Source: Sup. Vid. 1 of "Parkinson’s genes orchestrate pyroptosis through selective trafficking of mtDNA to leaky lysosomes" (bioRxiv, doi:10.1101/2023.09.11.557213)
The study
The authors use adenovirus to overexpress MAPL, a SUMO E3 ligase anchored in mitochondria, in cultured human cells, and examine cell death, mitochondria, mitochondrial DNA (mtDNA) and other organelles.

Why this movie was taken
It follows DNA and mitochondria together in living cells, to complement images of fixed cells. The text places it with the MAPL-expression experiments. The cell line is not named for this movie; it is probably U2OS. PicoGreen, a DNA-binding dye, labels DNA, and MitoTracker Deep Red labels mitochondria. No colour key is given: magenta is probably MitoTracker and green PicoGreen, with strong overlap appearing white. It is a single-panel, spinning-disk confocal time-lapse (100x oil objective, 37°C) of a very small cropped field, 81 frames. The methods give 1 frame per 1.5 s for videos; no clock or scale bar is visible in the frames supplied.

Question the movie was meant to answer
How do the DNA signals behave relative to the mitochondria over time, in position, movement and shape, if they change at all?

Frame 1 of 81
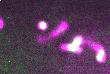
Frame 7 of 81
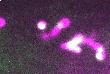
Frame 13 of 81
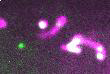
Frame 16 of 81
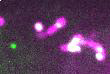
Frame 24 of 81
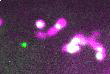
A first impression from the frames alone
A compact DNA particle appears at a mitochondrial tip and leaves at once without MitoTracker, while the mitochondrion stays intact. Seen: no particle is visible at the fork tip in the earlier frames shown. At frame 10 a PicoGreen body touches the tip, with a small pale overlap in the MitoTracker edge. By frame 12 it is compact, bright, far away and free of MitoTracker, and the tip looks unchanged. Inference: a whole packed nucleoid or a DNA-containing vesicle may have left through one end without rupture or lasting MitoTracker loss. This would be local, quantal exit, unlike diffuse leakage. The alternative is a pre-existing object that passed the tip or came into focus there. Frame 1 may hold a very faint smudge beyond the tip, too weak to call, which would favour that alternative. The tip holds little DNA beforehand, so DNA would have had to cross it within one frame.

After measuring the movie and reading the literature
DNA speck appears at a mitochondrion's tip, leaves
In one event in one movie, a compact DNA-stained speck shows up against the tip of a mitochondrion and is far away 1.5 seconds later; it is real, but it is the event the authors already print as mtDNA release, and this movie cannot tell release from a speck that was passing by.

The test that release most needs came out against it: the parent mitochondrion shows no measurable loss of DNA signal. Tests of membrane, TFAM, depth and MAPL dependence cannot be run on this clip.

The first reader's observation itself holds, for one event in one movie. No convincing free DNA particle is detected in frames 1-9. At frame 10 a green body lies against the pointed tip of the forked mitochondrion, and one frame later it is 28 pixels away. The tip's green signal rises about 2.8-fold for that single frame and returns to baseline. The particle has its full integrated brightness from frame 10, stays compact, slows within two frames, and carries no MitoTracker above noise. The mitochondrion does not break; its tip drifts back slowly by one to three pixels.

To ask whether a loss would have shown, I added the particle digitally to the fork with the same display clipping. The sum changed by 1,000-4,300 units (median about 2,600). The real change was -529 with a standard error of about 425. With background subtracted the fork even rises 5.8%, while two reference objects fall about 3%; a third object rises 40%, so these sums also respond to shape and focus. A particle in the most saturated core, or dye fluorescing differently inside, could escape the test. No bud or tubule precedes the event. The particle later fades to about a quarter of its brightness within two frames, so sudden fading is something it demonstrably does. The other free particle in this movie enters from the image edge.

On the other side, in-plane passage over the arched arm is disfavoured, and only 16% of free area lies within four pixels of a mitochondrion. A faint patch beyond the tip in frames 1-7 barely exceeds the highest of nine control blocks (7.2 against 7.1), so it neither makes nor excludes a precursor. I put exit at even odds.

Neither of the two other movies shows a free particle appearing at a tip (0 of 2). They warn that a stalked bud can lose its magenta for a single frame.

None of this is a new finding. The source paper prints these three frames, mirrored, as Fig. 2D, labels them an mtDNA efflux event, and describes rapid linear release resembling mitochondrial-derived vesicles. Its Rho0, MIRO and VPS35 data support mtDNA-derived foci in general. The published version adds vesicles with DNA and complex I but no TOM40. What is added here is only a caution: this showcase example lacks a measurable loss from its supposed parent. Unsaturated 3D data with nucleoid and membrane markers would decide it.

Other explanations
1) Pre-existing particle emerging from behind the fork or from another focal plane: about 45%. For: no fork loss; already in a fast run when first seen (28 px/frame); fades rapidly later; the second particle shows that free particles exist independently of this tip. Against: no convincing precursor. A faint patch near (48-49,44) in frames 1-7 has a block-mean contrast of 7.2, against 131 for the particle. It ranks first of 10 seven-frame blocks, but another block reaches 7.1 and two more exceed 5, so it is not convincing and not fully excluded. The frame 1 smudge at (53,59) has contrast 12 in frame 1 only and does not persist.
2) Straight in-plane passage at constant speed over the arched arm: about 3%. Green at four of the five sampled arm positions is 65-72 at frame 9, no higher than in frames 1-8; the fifth, beside the bright fork, is also not raised (171.8 against 179.1+/-18.7).
3) Diffuse leakage or rupture: under 2%. The particle stays compact and the mitochondrion keeps its MitoTracker.
4) Noise, bleed-through or compression artefact: under 1%. It is tracked for more than 15 frames at about 30 SD. The pale overlap at frame 10 may be only optical blur and coarse colour compression (inference).

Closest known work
Nearest: source preprint 10.1101/2023.09.11.557213 (opened): the same event with the same reading. Nothing of the observation is left as new; only the parent-loss and precursor measurements are added.
PMC12527936, Nat Cell Biol 2025 (opened): published version. Fig. 3a and Supplementary Video 1 report release of mtDNA in U2OS cells expressing MAPL for 24 h. It adds TOM40-negative/complex I-positive/DNA-positive MDVs and DNA at the tip of a thin complex I tubule. I could not view its Fig. 3a, so identity with this clip is likely but unverified.
PMC10017517, Nature 2023 (opened): DNA-positive, TFAM-positive MDVs after fumarate hydratase loss. Different trigger; the passages I read show static images, not a filmed exit.
PMC11970507, Sci Adv 2025 (opened): DNA transferred to a recycling organelle; CLEM found no DNA in small free vesicles or free in cytoplasm in 6 cells. This differs from the free-particle reading.
PMC9640553 and PMC7478960 (search abstracts only): endosomes at nucleoids under mtDNA damage; nucleoids moved by KIF5B-driven tubulation.

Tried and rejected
Precursor search at two blur scales in frames 1-9: nothing convincing; the search finds the particle from frame 10. A masked block test of the faint (48,44) patch failed because the mask covered it; an unmasked look-elsewhere test found 7.2 against 1.7-7.1 in nine other blocks, so it is inconclusive. Back-projection along the arm: no hidden particle. Fork loss: not seen; injection used as positive control, reference objects compared. Onset count: six flagged; by position, one is the tip event, one the image-edge entry at frame 34, and four look like the same two dim tracks crossing threshold again (inference). Green-only detector on the other movies: in file05 a green-only body at frame 21 is a stalked bud that is white in neighbouring frames, so one frame without magenta proves little. In file04 the bright free DNA objects mostly carry the dextran signal and lie 5-31 px from mitochondria. Scale: the Fig. 2D bar implies about 31 nm/px by my landmark estimate, whereas an assumed 6.5 um camera pixel at 100x gives 65 nm/px and fits the spot width better; speed is only bracketed at about 0.6-1.2 um/s (inference).

